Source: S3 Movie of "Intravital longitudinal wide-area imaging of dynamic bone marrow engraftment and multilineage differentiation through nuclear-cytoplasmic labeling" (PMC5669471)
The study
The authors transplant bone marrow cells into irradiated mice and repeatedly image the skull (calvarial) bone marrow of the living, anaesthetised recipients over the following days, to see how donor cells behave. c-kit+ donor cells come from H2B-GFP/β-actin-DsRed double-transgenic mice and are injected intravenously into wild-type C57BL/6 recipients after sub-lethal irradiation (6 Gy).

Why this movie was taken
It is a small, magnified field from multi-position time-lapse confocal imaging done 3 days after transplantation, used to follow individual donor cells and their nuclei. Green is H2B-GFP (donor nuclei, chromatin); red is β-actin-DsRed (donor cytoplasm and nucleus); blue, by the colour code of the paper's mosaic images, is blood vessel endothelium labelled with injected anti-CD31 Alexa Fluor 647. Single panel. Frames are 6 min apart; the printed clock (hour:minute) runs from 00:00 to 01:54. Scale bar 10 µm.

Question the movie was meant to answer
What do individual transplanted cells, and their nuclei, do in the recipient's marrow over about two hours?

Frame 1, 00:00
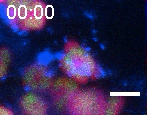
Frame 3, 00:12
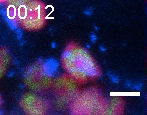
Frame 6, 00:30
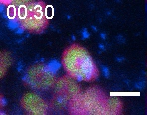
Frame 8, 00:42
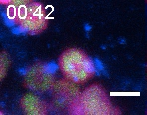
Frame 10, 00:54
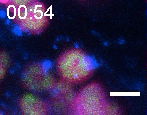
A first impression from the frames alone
Division axis and daughter protrusions repeat the mother's polarity from before rounding. Seen: until 00:24 the mother is elongated, with a DsRed-rich, chromatin-poor cap at one end and a taper at the other. It is round from 00:36 to 01:18. The chromatin sets then separate roughly along the old long axis, the upper daughter regrows a DsRed-rich cap on the side where the mother's cap was, and the lower daughter tapers at the opposite side by 01:54. Established: in cultured adherent cells, retraction fibres and interphase shape can orient spindles. Inference: adhesion traces or local niche geometry may have kept a polarity memory through more than 40 min of roundness in living marrow. A daughter pushing away from its sister would give the same direction once the spindle is set, so the cap is not independent evidence.

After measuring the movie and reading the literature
Dividing marrow cell splits along old axis
In one of four measurable divisions, a transplanted marrow cell split roughly along the long axis it had before rounding up, and one of its two daughters grew a bump on the mother's old side, which chance or free space around the cell could equally explain.

The decisive tests cannot be run here: there is no z-stack, no membrane or adhesion label, and only one mother cell with a resolved shape before rounding. The one replication test that could be run went against the claim: in three other divisions of S1 the nuclear axis beforehand lay about 43, 42 and 75-90 degrees from the division axis. So one of four measured divisions fits.

In that one, a donor cell in irradiated mouse marrow is elongated for half an hour, rounds up and divides at 01:24. Before rounding its outline points at 115-123 degrees and its nucleus at 126-138. The chromatin sets separate at 135-143. The cell is nearly round at frames 9-14 (aspect ratio 1.01-1.10), with slight elongation on the old axis at frame 8. A match this close to the outline has a chance probability of about 0.22, and finding at least one in four about 0.63 (inference).

One of two daughters repeats the mother's side. The mother's chromatin-poor cap points at 115-118 degrees, the upper daughter's at 99-102, closer to the mother's cap than to the line joining the sisters. Pushing off the sister is therefore a poor sole cause. In S1 the cap is still visible at frame 31. The lower daughter shows only a small bulge on the predicted side, then points straight down.

The cause is untested. The upper side faces a region mostly free of donor cells, with neighbours below. The simplest inference is that shape or surroundings biased the spindle and the daughter extended into the same space. Against a cell-held memory, the nuclear axis wandered while the cell was round (155, 134, 177, 9, 31, 34, 37, 143 degrees), so rotation or flattening is possible. A slow focal shift may also have contributed: a neighbour narrowed from 73 to 55 pixels as the cell rounded. The other three divisions are weak counterexamples, because their interphase outlines were not resolved. S2 was too dim or cropped.

The paper shows this division in Fig 4B from 01:12, after the elongated phase, and describes chromosome shape and timing, not orientation. The nearest paper opened already shows spindles aligning with the interphase axis despite rounding, in culture; long-axis division in 3D matrix and footprint memory are also known, as is shape retention through mitosis in vivo. What is left is one suggestive marrow example of a known kind.

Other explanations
1. Chance alignment, about 30%. For: p about 0.22 for one event and about 0.63 for at least one of four; 0 of 3 other divisions match. Against: the cap match is a further coincidence, though not independent of free space.
2. Cell-intrinsic or adhesion-based memory through rounding, about 10%. For: residual axis at frame 8; caps within 13-19 deg. Against: nuclear axis runs 155, 134, 177, 9, 31, 34, 37, 143 at frames 7-14, so rotation, deformation or flattening cannot be excluded; lower daughter does not keep the taper. No molecular marker.
3. Focal shift as main cause of the apparent rounding, about 5%. For: neighbour narrows 73 to 55 px as the cell rounds; frame 7 smaller and brighter. Against: round for 8 frames, neighbour correlations stay high.
Daughter pushing away from sister: predicts a cap near 135-140 deg; observed 99-102, so poor as the sole cause of the cap.

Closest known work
Nearest opened: PMC7521479 (passages): spindles align with the interphase long axis despite rounding, without needing a fixed cue or physical memory; cultured cells and a model. What is left as new is only the setting: one donor cell in living marrow.
PMC4872764 (opened, passages): cells in 3D collagen divide along their long axis (R2 0.993, HT1080), and cites retraction-fibre memory in 2D; cancer lines that stay elongated, whereas this cell rounds.
PMC7614879 (opened, passages): daughters respread into the mother's footprint along retraction fibres; adherent culture.
PMC7619237 (opened, passages): motile cells in vivo can keep interphase shape through mitosis; endothelial, neural and other cells that evade rounding, whereas this cell rounds.
PMC4910015 and PMC12193269 (not opened, search abstracts only): interphase adhesion geometry or prometaphase axis predicts spindle axis.
Searches for division orientation of blood cells in living tissue showed no direct match; absence in these searches is not proof.

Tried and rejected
Other divisions as replicates: 0 of 3 nuclear-axis comparisons match. Nuclear axis in the round phase as a memory trace: does not hold the old axis. Lower daughter's taper: not kept. Plain red outlines leaked into the neighbour and were discarded. Radial profiles are contaminated where neighbours touch; used only on free sides. The outline of the S1 cell beside the yellow arrow leaked and was dropped. S2 divisions had no measurable mother. Registration is pinned by the overlay and not used to exclude drift.

